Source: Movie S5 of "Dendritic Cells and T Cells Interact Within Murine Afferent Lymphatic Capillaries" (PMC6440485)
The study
The authors use intravital microscopy of the ear skin of anaesthetised mice to follow dendritic cells (DCs) and T cells inside lymphatic capillaries during skin inflammation.

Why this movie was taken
It belongs to the experiments in ears inflamed by a contact-hypersensitivity response to oxazolone. The hosts are hCD2-DsRed×Prox1-GFP mice: endogenous, polyclonal T cells are red and lymphatic vessels green. Bone marrow-derived DCs labelled with DeepRed (cyan), not exposed to oxazolone, were injected into the ear skin five to six hours before imaging. The experiment used wild-type and MHCII-deficient (I-A/I-E-/-) DCs; the caption does not say which are shown. The caption says "movies", so there may be more than one clip and the clock may restart. A title card comes first. Images are 3D reconstructions of z-stacks, one every 30 s, played at 10 frames/s (300× accelerated). The printed clock reads 0:45:30 at the end. Scale bar 30 µm.

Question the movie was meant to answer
How do the transferred DCs and the T cells move inside the lymphatic capillaries, do they come into contact, and if so for how long?

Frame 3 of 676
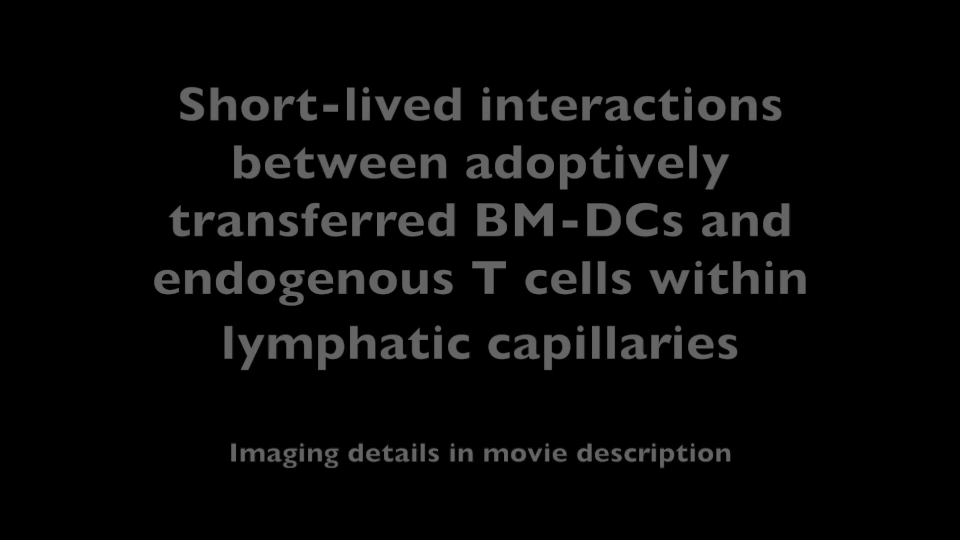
Lymphatic capillaries are the blind-ended vessels through which immune cells leave the skin. Their endothelial cells, marked here by the Prox1-GFP reporter, form a thin wall with flap-like junctions. In other studies, DCs follow CCL21 through CCR7 and squeeze in through these gaps. Flow in the capillaries is slow, so DCs and T cells there mostly crawl along the endothelium, with passive transport taking over in the downstream collecting vessels. Oxazolone contact hypersensitivity recruits many T cells into the skin, and some exit by the same route, so both cell types can share one narrow lumen.

The experiment asks what happens when they meet. A T cell whose receptor recognises peptide on MHCII typically slows and holds on to the DC, whereas adhesion without recognition, or mere crowding, should give briefer contacts. The transferred DCs were not exposed to oxazolone and the hCD2-DsRed T cells are polyclonal, so few pairs should be matched for antigen; brief contacts would be my expectation whether or not these DCs carry MHCII.

No tissue is visible yet. The title card announces "short-lived interactions", which is the authors' conclusion and remains to be checked. By the time of imaging, the DCs have had five to six hours to enter vessels.

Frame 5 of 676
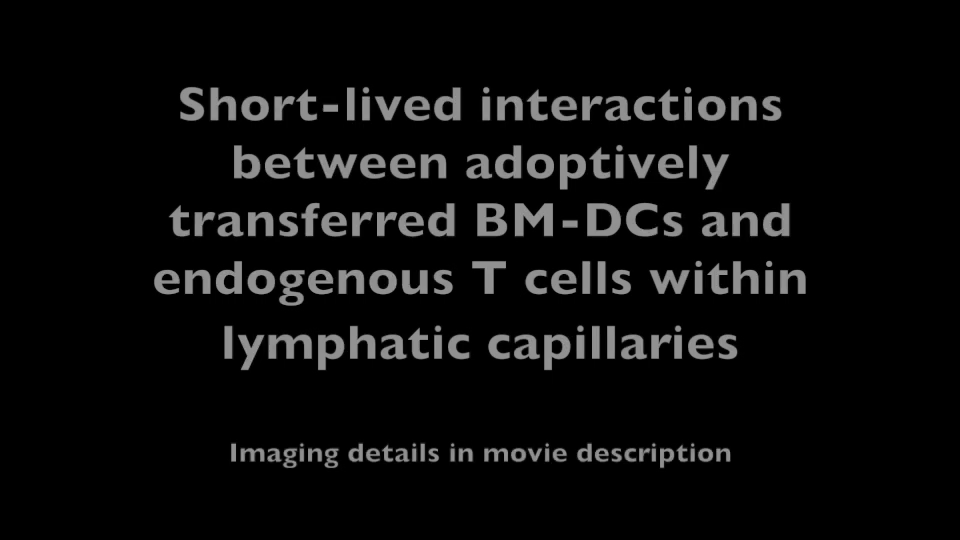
No cells or vessels are in view yet: the title card is only fading in, so this interval says nothing about how the DCs and T cells behave, and the claim of short-lived contacts still has to be tested against the tissue.

One point will help when the vessels appear. With a stack every 30 s, a T cell crawling at several micrometres per minute, a typical interstitial speed in other studies, would shift by only a few micrometres between images, less than its own diameter, so individual contacts should be traceable. A touch lasting well under 30 s could be missed altogether. Apparent overlap of a DC and a T cell in a 3D reconstruction may also mean that one lies above the other in the lumen, so a change in the T cell's speed, or joint movement of the pair, would be better evidence of adhesion than overlap alone.

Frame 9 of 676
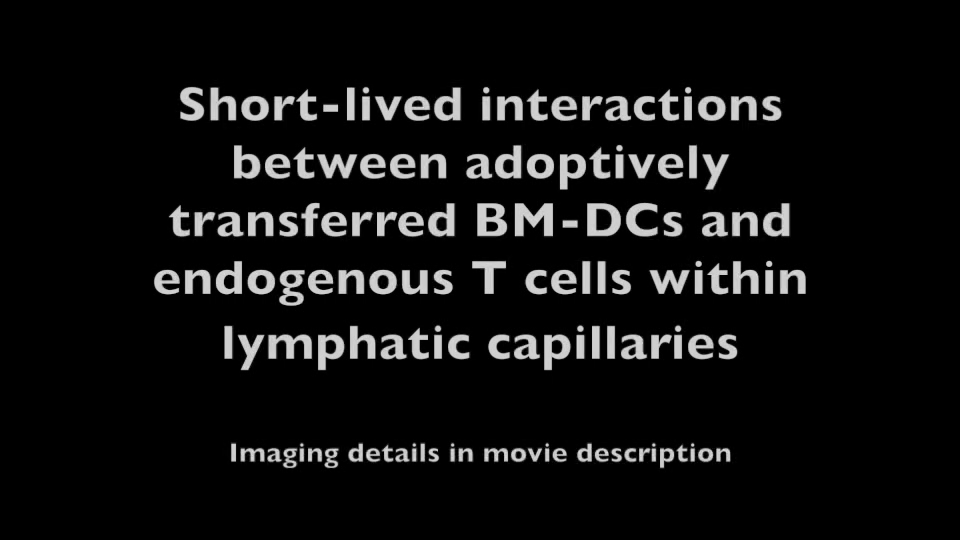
The DCs, T cells and vessels are still out of view behind the title card, so this interval adds nothing about how they move or how long they touch.

The card's wording does raise two points for later. "Endogenous T cells" is a mixed population: the hCD2-DsRed reporter does not separate CD4 from CD8 cells, and only CD4 T cells normally recognise peptide on MHCII. In other studies CD4 cells, including regulatory T cells, make up much of the T-cell traffic leaving skin, but the subset of any one cell here will be unknown. "Within lymphatic capillaries" also needs checking cell by cell, because the DCs were injected into the surrounding tissue and T cells infiltrate it too. Only pairs enclosed by the Prox1-GFP endothelium in depth can tell us about contacts in the lumen.

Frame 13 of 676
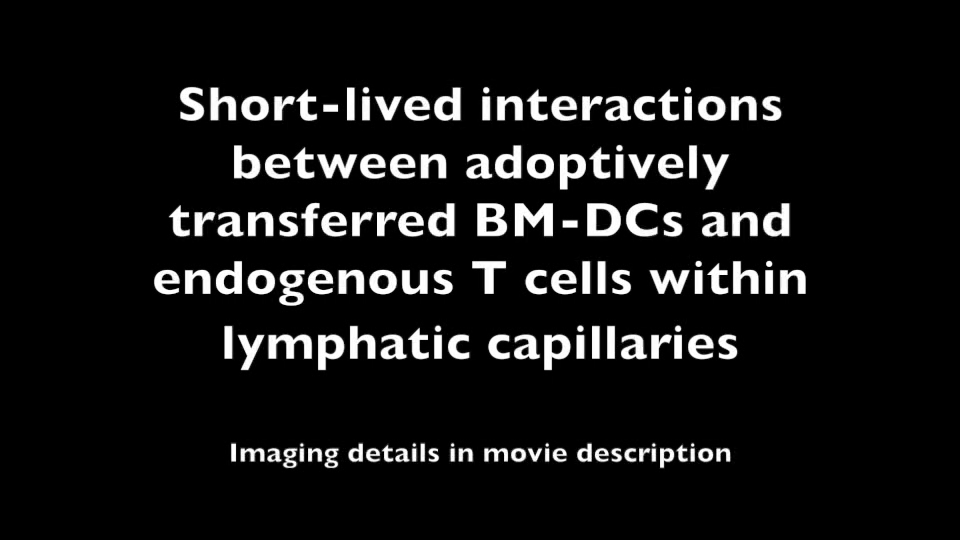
The DCs and T cells remain unseen, because only the title card has reached full brightness, so the movie still offers no evidence on how they move or how long they touch.

My earlier expectation of brief contacts needs one qualification. The DCs were not exposed to oxazolone before transfer, but they then spent five to six hours in skin that had been challenged with it, and could have taken up hapten-modified proteins there. Polyclonal T cells in such skin probably include some hapten-specific ones, so a few matched pairs are possible. Loss of MHCII would also leave MHCI in place, and in other studies CD8 cells, which recognise peptide on MHCI, are important effectors in contact hypersensitivity. An occasional long contact would therefore not reveal by itself which DC genotype is shown.

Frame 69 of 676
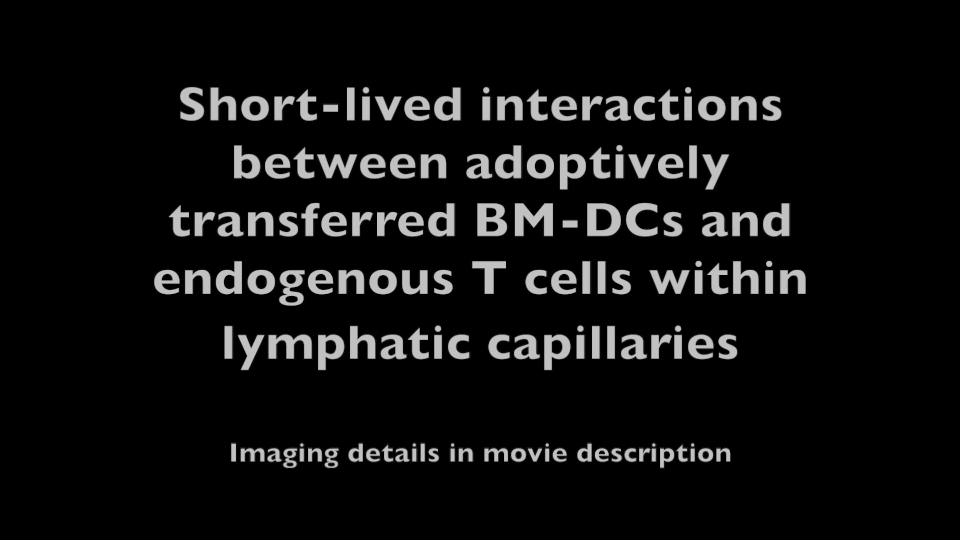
The DCs, T cells and capillaries are still out of view; the title card has only begun to fade, so nothing yet shows how these cells move or whether they touch.

"Short-lived" needs a scale before the tissue appears. In lymph nodes, other studies find that T cells without a matching antigen usually stay with a DC for only a few minutes, whereas matched cells can remain attached for hours. If the final clock reading of 45 min 30 s covers one continuous recording, it is long enough to separate these two patterns but not to time a stable contact in full. A pair already touching at the start or still touching at the end would give only a minimum duration, and a cell leaving the imaged volume would also cut its contact short. The clearest brief contacts will be those whose start and separation are both seen.

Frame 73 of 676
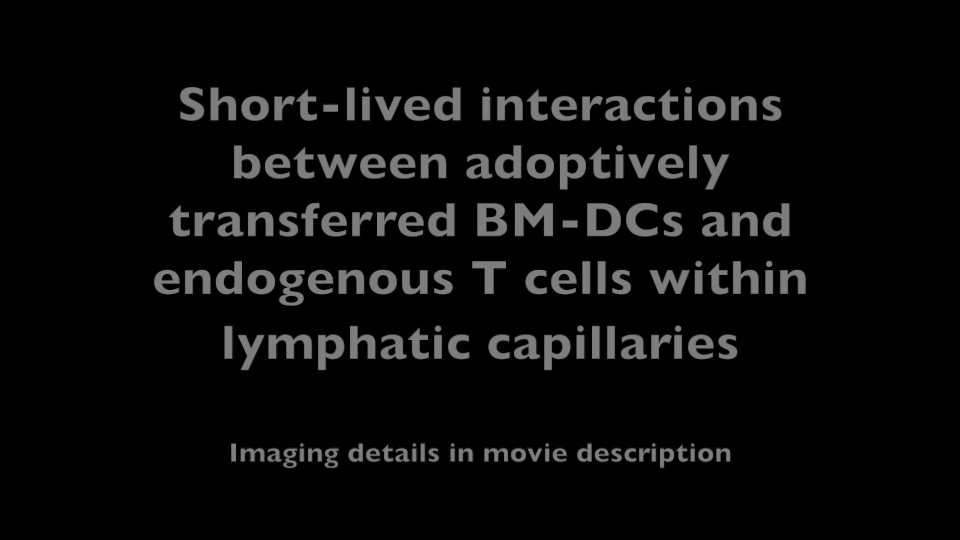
The DCs, T cells and capillaries have still not appeared, since the title card is only fading further, so nothing here tests whether contacts in the lumen are brief.

A T cell that pauses in the lumen need not be held by a DC. In other studies, inflamed lymphatic endothelium raises its ICAM-1, and T cells inside capillaries use LFA-1 to grip it as they crawl. Because LFA-1 can also bind ICAM-1 on a DC, a T cell could slow on either surface. When the vessels come into view, T cells crawling on stretches of Prox1-GFP endothelium with no DC nearby will therefore be the comparison: a T cell that stops only beside a DC would point to the DC, whereas similar pauses elsewhere would point to the vessel wall.

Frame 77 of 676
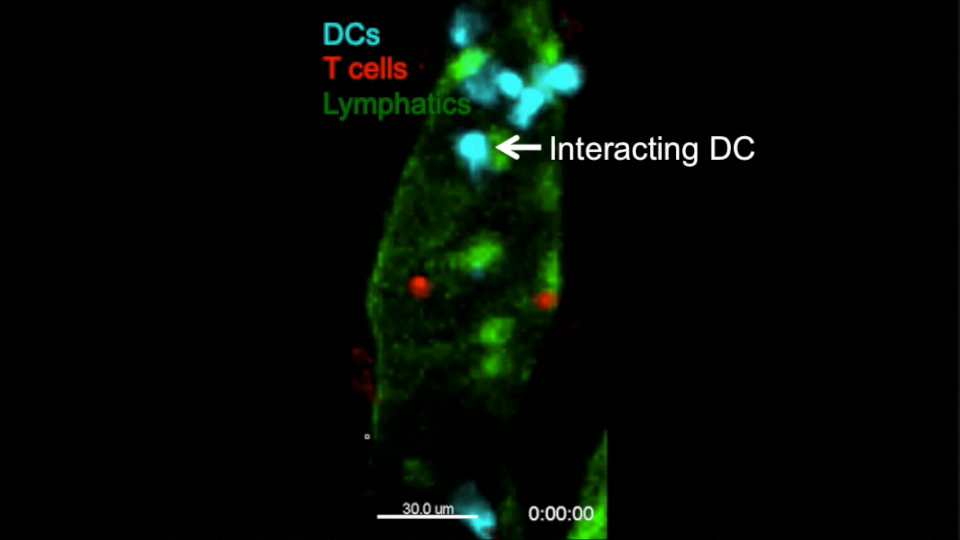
The inflamed skin now comes into view at clock zero, with transferred DCs and endogenous T cells sharing a stretch of lymphatic capillary about 55 µm wide. The Prox1-GFP endothelium outlines a thin wall, and its brighter patches are probably the thicker parts of the endothelial cells around their nuclei. At that width the cells need not be forced together by crowding.

Several DCs gather at one end, perhaps near a shared entry site or where they pause on the wall; one overlaps the vessel edge, so it may be crossing or outside. The DC labelled as interacting sits apart from them and extends a short process. Two small, round T cells lie roughly 45–50 µm from it, one against the wall, so neither touches it yet. If one approaches, the start of contact can be timed. Fainter T-cell signal beside the vessel is probably interstitial.

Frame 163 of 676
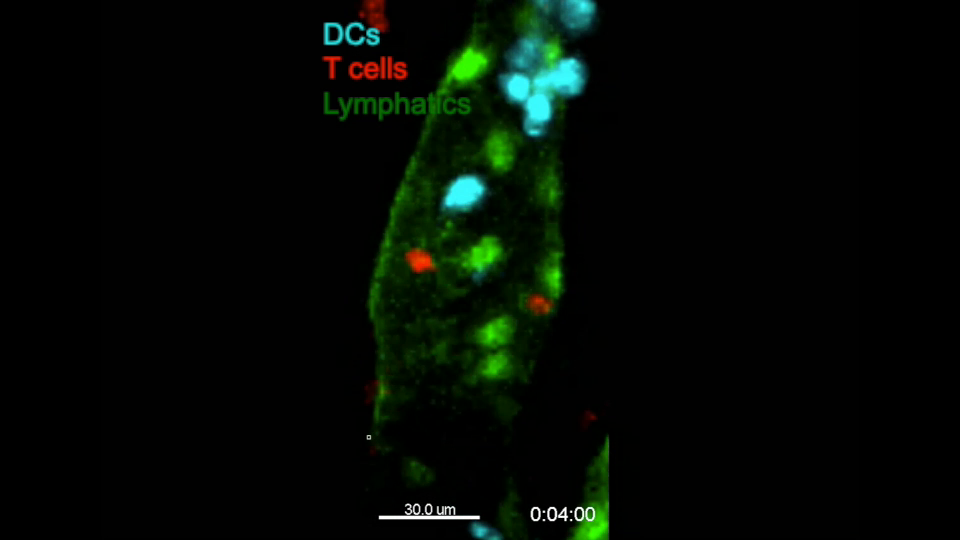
The annotated DC and the nearer T cell are crawling towards each other but have not met: the distance between their centres has shrunk from about 44 to 25 µm. The DC leaves the cluster at roughly 3 µm/min; its process lengthens ahead, then is no longer seen once the body has advanced into a compact, elongated shape. This fits an actin-driven cycle of protrusion and retraction.

The T cell covers about 8 µm the opposite way and changes from round to angular, as expected of a polarising, crawling cell. Because the two move in opposite directions past stationary endothelial patches, flow cannot be carrying both. Their approach could be chance or guidance; one encounter cannot tell.

The T cell near the opposite wall shifts only about 2 µm, with no DC beside it, so slow T-cell movement here does not require a DC. The clustered DCs change shape but mostly stay put, perhaps adhering to endothelium or one another.

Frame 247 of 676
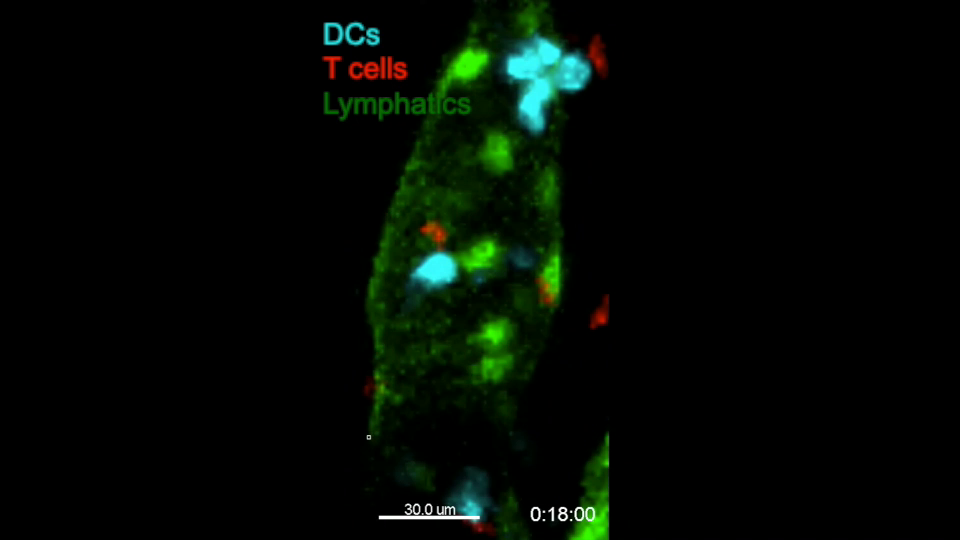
The annotated T cell meets the DC, crosses its face and emerges on the other side within about a minute, more like a scanning contact than a fixed synapse. The cells touch by 7 min, the T cell overlies the DC at 7 min 30 s, and by 8 min it lies on the far side. It then turns back and keeps to the DC's edge while the DC travels about 15 µm down the vessel by 16 min. This joint movement suggests adhesion, perhaps LFA-1 on DC ICAM-1, though crawling over the same wall could contribute.

The DC keeps moving at about 2–3 µm/min, then doubles back by several micrometres, so contact does not arrest it. At 18 min the T cell is angular and linked to the DC by a thin extension, possibly a trailing uropod before detachment. No gap wider than about 1.5 µm opens after they meet, so the association has lasted about 11 min and has not clearly ended; this duration does not reveal antigen recognition.

The T cell at the opposite wall still moves only a few micrometres without a DC, so the endothelium may also retain T cells. In other studies, T cells in inflamed lymphatic capillaries crawl with the help of LFA-1 and ICAM-1 (PMC10452152).

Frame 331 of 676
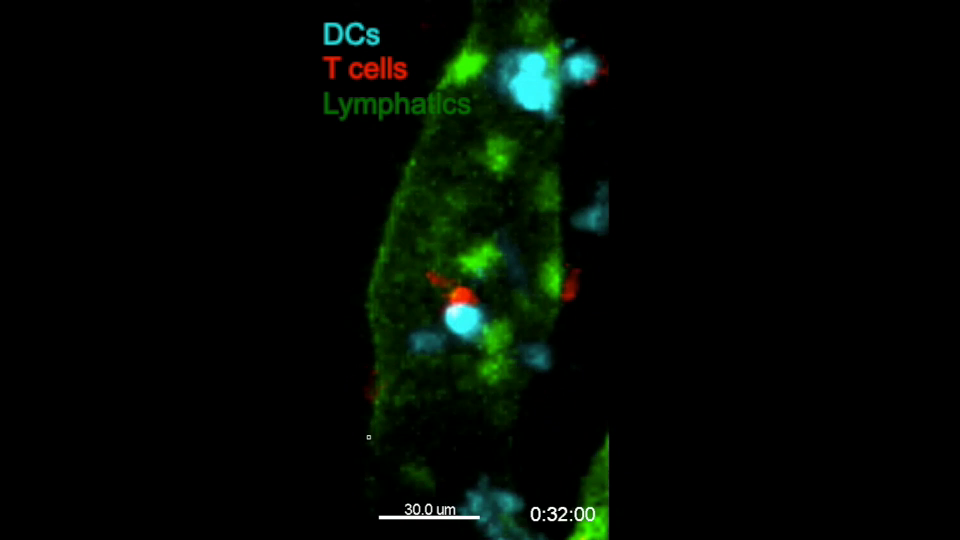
The annotated DC now gains a second T cell while keeping the first. The DC first stretches to about 22 µm, probably pushing a process away from the first T cell, then retracts it by 21 min; a 1–3 µm gap separates that pair from 20 min 30 s to 23 min, apart from a thin strand at 22 min. The DC then drifts and the T cell follows, so this T cell, if tracked correctly, has been with the DC for about 25 min. That strains "short-lived", though its mobility still looks like scanning, and adhesion without antigen could explain it.

A second, brighter T cell crawls up the vessel, making net progress of only about 3 µm/min before accelerating to about 13 µm/min from 24 to 26 min. It touches the DC at 26 min, then stops elongating, rounds up and lies mainly against the first T cell. From 29 min 30 s it keeps to the DC, and both move the same way at a few micrometres per minute, which favours adhesion over chance overlap. The DC does not advance towards it during its final approach. By 32 min the dim first T cell is stretched away, perhaps starting to detach.

The T cell at the opposite wall moves outward by about 6 µm between 21 and 23 min, from inside the Prox1-GFP outline to straddling it. It may be crossing out of the vessel, or crawling over a curved edge; depth is unclear.

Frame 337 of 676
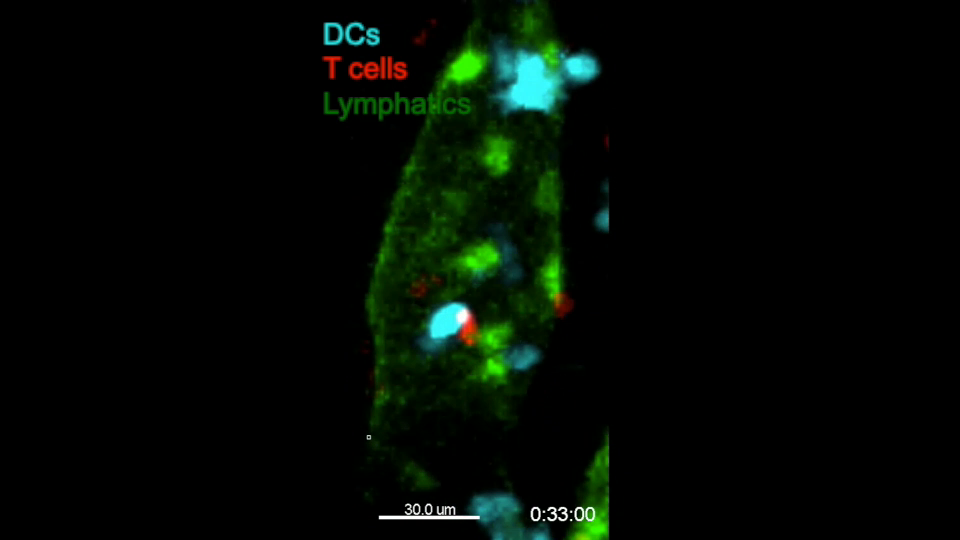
The first T cell appears to have let go of the annotated DC: at 32 min its stretched body still reached the newcomer on the DC's upper surface, but by 32 min 30 s a gap has opened, and at 33 min its dim remnant lies about 13 µm from the DC's centre. If it is the same cell throughout, the association lasted roughly 24–26 min, possibly with breaks. Its fading signal suggests that it is also moving in depth.

The second T cell stays attached but mobile. It slides over the DC's shoulder to the opposite flank, covering about 9 µm in one minute, so its earlier slowing was not a lasting arrest. The DC meanwhile changes from round to elongated and shifts about 4 µm sideways; this probably contributes to their changed arrangement. Such sliding fits weak, renewable adhesion better than a fixed synapse, though it cannot exclude antigen sensing.

The T cell at the opposite wall moves about 6 µm along the endothelium without a DC, so it is not simply stuck there.

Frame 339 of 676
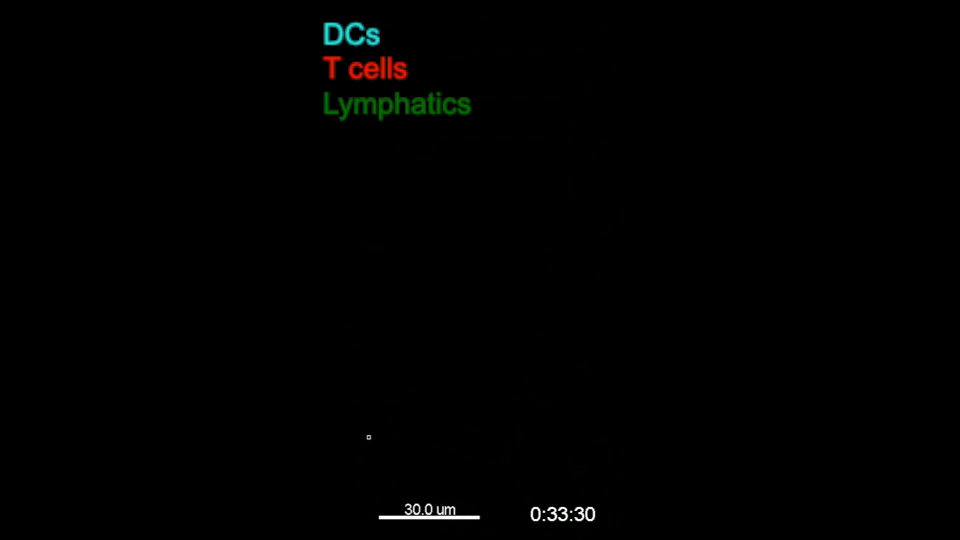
The DCs, T cells and endothelium have almost certainly not changed as abruptly as their signals suggest. Prox1-GFP, DsRed and the DeepRed dye all vanish within one 30 s step while the clock runs on to 33 min 30 s, and no cell death, bleaching or departure would remove three independent labels, including a fixed vessel wall, at once. This is an empty time point or the end of a recording, so it says nothing about whether the pair separated.

It does limit the timing. The second T cell was still on the DC at 33 min: it first touched at 26 min, was partly separated by small gaps until 29 min, and has stayed closely apposed since 29 min 30 s. Its association therefore lasted at least about 7 min, of which the last 3 min 30 s were close, with its end unseen. The first T cell's apparent release rests on only two images, and a return to the DC cannot be excluded. If the same vessel reappears after one missing stack, a T cell moving at about 13 µm/min could have shifted by more than its own diameter, so identities will need rechecking.

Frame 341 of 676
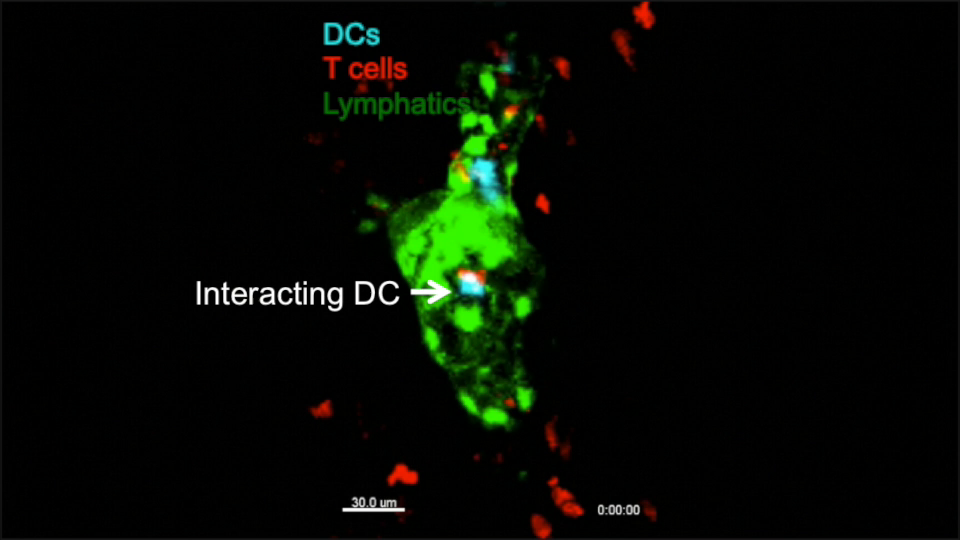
The recording restarts at clock zero in a different stretch of lymphatic capillary, so the first pair cannot be followed further: its second T-cell association remains a minimum of about 7 min, and the first T cell's release rests on the last two images. This capillary swells to about 75 µm, narrows to a neck and tapers to a closed-looking end, perhaps a blind tip.

The annotated DC already has T-cell signal capping one side, broad enough for one spread cell or two small ones, so contact began before imaging and its full length cannot be measured. The signals overlap strongly, suggesting close apposition, but stacking in depth would look similar. The pair lies well inside the Prox1-GFP outline, probably in the lumen. The DC is compact, while DC signal in the neck is elongated, as if one cell were crawling or squeezed, or two lay end to end.

Many T cells lie outside the vessel, consistent with inflamed skin. Nothing shows whether this clip uses the other DC genotype.

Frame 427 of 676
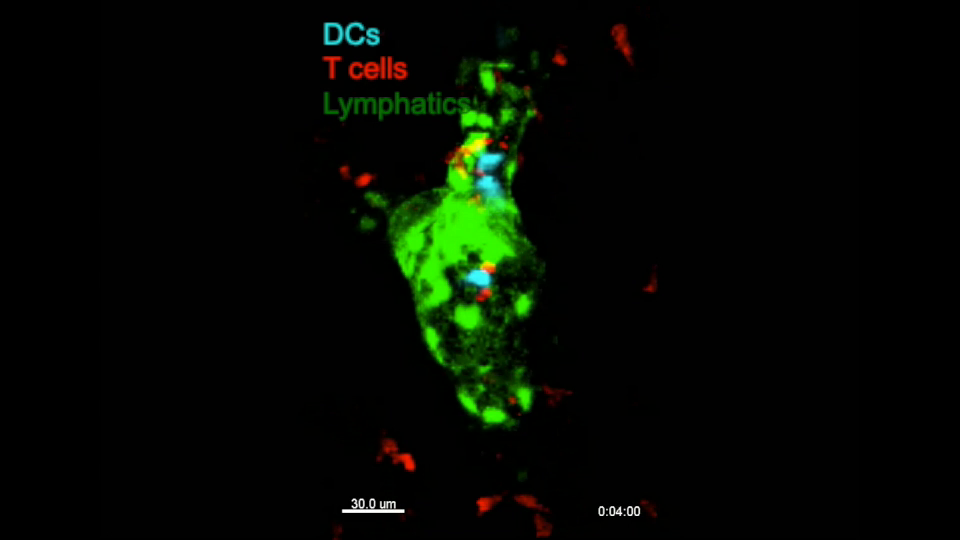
The DC is accompanied by what are probably two T cells, which shift around its surface rather than settling into fixed synapses. The capping signal separates within 30 s into a larger, brighter piece and a smaller, dimmer one; the dimmer first overlies the DC, and from 2 min the two lie on opposite sides, about 13 µm apart at 4 min. They keep their different size and brightness, which fits two cells better than one T cell stretched around the DC with its middle hidden, though that is not excluded. Both stay within about 2 µm of the DC's edge for the 4 min.

The DC shifts about 9 µm in 30 s, then partly returns, while both T-cell signals stay with it, which favours adhesion over chance overlap. Outside the vessel, one T cell covers about 18 µm in the first 2 min, so the group is confined by comparison, though the endothelium may contribute.

In the neck, the elongated DC signal now shows two bodies, so it is either two overlapping DCs or one that is constricting. T-cell signal appears beside it too, but contact there is unproven.

